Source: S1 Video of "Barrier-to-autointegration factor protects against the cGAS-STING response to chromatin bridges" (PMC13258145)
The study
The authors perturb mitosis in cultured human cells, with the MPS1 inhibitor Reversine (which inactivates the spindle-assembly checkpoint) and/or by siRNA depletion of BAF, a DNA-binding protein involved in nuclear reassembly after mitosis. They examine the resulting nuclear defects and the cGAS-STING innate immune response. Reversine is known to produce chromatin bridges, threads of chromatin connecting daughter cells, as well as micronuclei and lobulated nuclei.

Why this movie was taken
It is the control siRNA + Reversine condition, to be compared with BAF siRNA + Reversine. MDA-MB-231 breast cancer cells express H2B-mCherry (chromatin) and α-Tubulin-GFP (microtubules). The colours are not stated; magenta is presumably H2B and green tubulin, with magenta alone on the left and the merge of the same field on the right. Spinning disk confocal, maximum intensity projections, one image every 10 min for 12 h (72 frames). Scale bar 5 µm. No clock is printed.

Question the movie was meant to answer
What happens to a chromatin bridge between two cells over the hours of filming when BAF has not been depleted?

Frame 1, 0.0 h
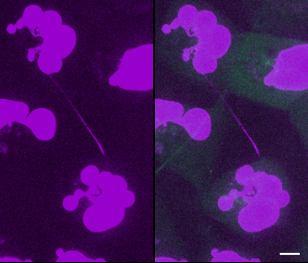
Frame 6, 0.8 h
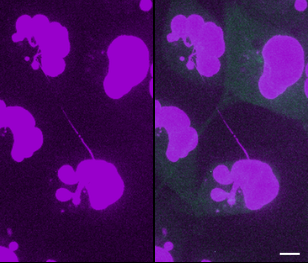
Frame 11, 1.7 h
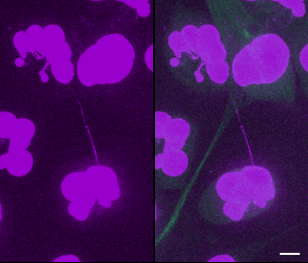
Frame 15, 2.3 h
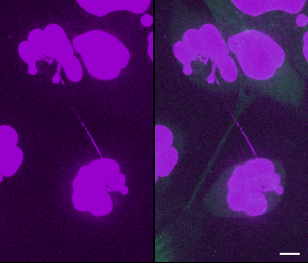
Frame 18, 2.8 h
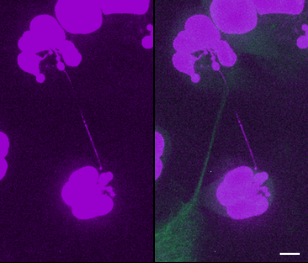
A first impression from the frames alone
Both bridged nuclei appear to make a large turn in the same sense without winding up or breaking the bridge. Seen: the lower nucleus's budded cleft faces left at 0-1 h, down near 1.3 h, right at 2.0-2.8 h, toward the sister at about 4-5.7 h and left again from 6.3 h, close to a full counterclockwise turn as displayed. The upper nucleus's hollow and stalked bud face left/down early, down until 4.0 h, right at 4.3-4.7 h, up from about 5 h, then drift to the upper left, also counterclockwise. The bridge keeps pointing at the sister and stays nearly straight. The notes record separate turns and swinging buds but not this cumulative, same-sense turn. Known: interphase nuclei can rotate, driven by microtubule motors. Inference: a strand fixed to the outer rim should be dragged round and wound up, so the real anchor may lie near the rotation axis or in the hollow, slide over the surface, or be wrapped out of sight. Rotation could also explain the changing visible length and the hidden ends. Lobe remodelling or out-of-plane tumbling could mimic part of the turn, and the display may be mirrored.

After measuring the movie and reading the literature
Two bridged nuclei turn without breaking their bridge
In one pair of sister nuclei still joined by a thread of chromatin, both nuclei appear to turn three-quarters to one full turn the same way over about seven hours while the thread stays unbroken and straight; how the thread avoids winding up was not established.

The decisive 3D test cannot be run on these projections, and the anchor test failed for one of the two nuclei. With those limits, the first reader's observation stands.

The two daughter nuclei are lobed, each with a hollow crossed by fine chromatin threads and stalked buds, and a thin bridge joins them for 12 h. Outlines of both held in all 72 frames. Matching each outline to the next, matching the nuclear shadow in the tubulin channel (cropped with the same outline, so not fully independent) and following the hollow give a net turn of 267-307° for the upper nucleus and 345-375° for the lower, both counterclockwise as displayed. One setting, three-frame lag, gives only 209° for the lower. The lower turns mostly in the first 4 h, pauses and partly reverses, then goes on; the upper is fastest at 4-5 h. After about 7-8 h there is no further sustained turn. The line joining the nuclei keeps its angle, and over frames 7-15 the lower cell's body does not follow its nucleus.

Why the bridge does not wind is not settled. For the upper nucleus the thread runs towards the hollow in 4 of 12 enlarged frames and later emerges from under the convex back, and its sideways position follows the hollow over frames 1-48. But at frame 1 it reaches the rim, and in the last two hours its position drifts while the nucleus is still. An inner anchor is therefore about even odds. The lower nucleus shows no fixed anchor. Hidden wrapping there is opposed by the bright segment's end moving away during the main turn, yet that end later comes back. Sliding, wrapping and an axial anchor all remain possible. The motor is untested.

It did not repeat: six of six nuclei in three other movies turned 33° or less, in HeLa or BAF-depleted cells, and one HeLa nucleus changed shape enough that a turn could be missed. So the count is one of four pairs, and shared handedness carries no weight.

The paper scores only breakage; Fig 7A's stills show the hollow moved, without comment, and Fig S13 adds nothing on turning. Sustained nuclear rotation is known, most closely in Caco-2 cells at about 50° per hour; passages read in two bridge papers do not mention it. What is left as new is one bridged pair that turned with its bridge intact: a new case of a known behaviour.

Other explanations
1. Tumbling or lobe remodelling produces most of the turn: about 15%. For: outlines change, and single lower steps reach 30-39° in 10 min. Against: mostly gradual same-sign steps and carried-along threads. The deciding 3D test cannot be run.
2. Whole-cell rotation contributes: about 15% for the lower cell, untested for the upper. Against, lower only: tail direction holds while the nucleus turns 111°.
3. Camera or pair rotation: excluded by the fixed axis.
4. Bridge wrapped round the lower nucleus out of sight: about 30%. A full rim turn needs about 185 px (49 µm). Against: in frames 1-24 the end of the bright segment moved away from the nucleus, from about 35 to 50-55 px. For: it then came back to about 40 px by frame 50 and 27 px by frame 72, and the thread runs down the nucleus's left side at frames 50-58, as either wrapping or a hollow anchor would give. Stretching may mask wrapping.
5. Strand sliding over the surface: about 30% for the lower nucleus, where neither fixed-anchor test passed.
6. Common drift of the field: two neighbours give net -3° (12 frames) and about -54°, the opposite sense, for one clipped by the field edge; no shared rotation.

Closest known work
Nearest: PMC12387757 (opened). Isolated Caco-2 nuclei rotate clockwise at about 50°/h, driven by actomyosin, and resume after division in two-cell colonies; it cites counterclockwise nuclear rotation in human fibroblasts. Same: sustained one-way turning at similar speed. Differs: no bridge, no lobed nuclei, other cells. What is left as new: one bridged, lobed pair that turns with its bridge intact.
PMC12528419 (opened in passages): bridged nuclei are under LINC-actin tension; no rotation passage returned.
PMC8505897 (opened in passages): bridges break in mitosis or persist; no rotation passage returned.
PMC13258145 (source): bridges persist or break; no turning.
PMC12940321 (search opening only): actin patches stabilise bridges.
Dynein-driven nuclear rotation is recalled, not retrieved by my searches, so the search for prior cases is incomplete.

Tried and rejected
First segmentation lost both nuclei; the second held. Lag-3 registration of the lower nucleus (+209°) was set aside because steps jump at the search limit, but is reported. Cell outlines that merged with neighbours were not used. The lower anchor test failed. Visible bridge signal falls from about 2,200 to 1,000 units; thinning, winding and bleaching cannot be told apart because the nuclei are saturated. Shared handedness rests on one pair (a 1 in 2 chance) and the display may be mirrored. Not run because the data do not exist: 3D landmark tracking, more control Reversine pairs, motor inhibition.

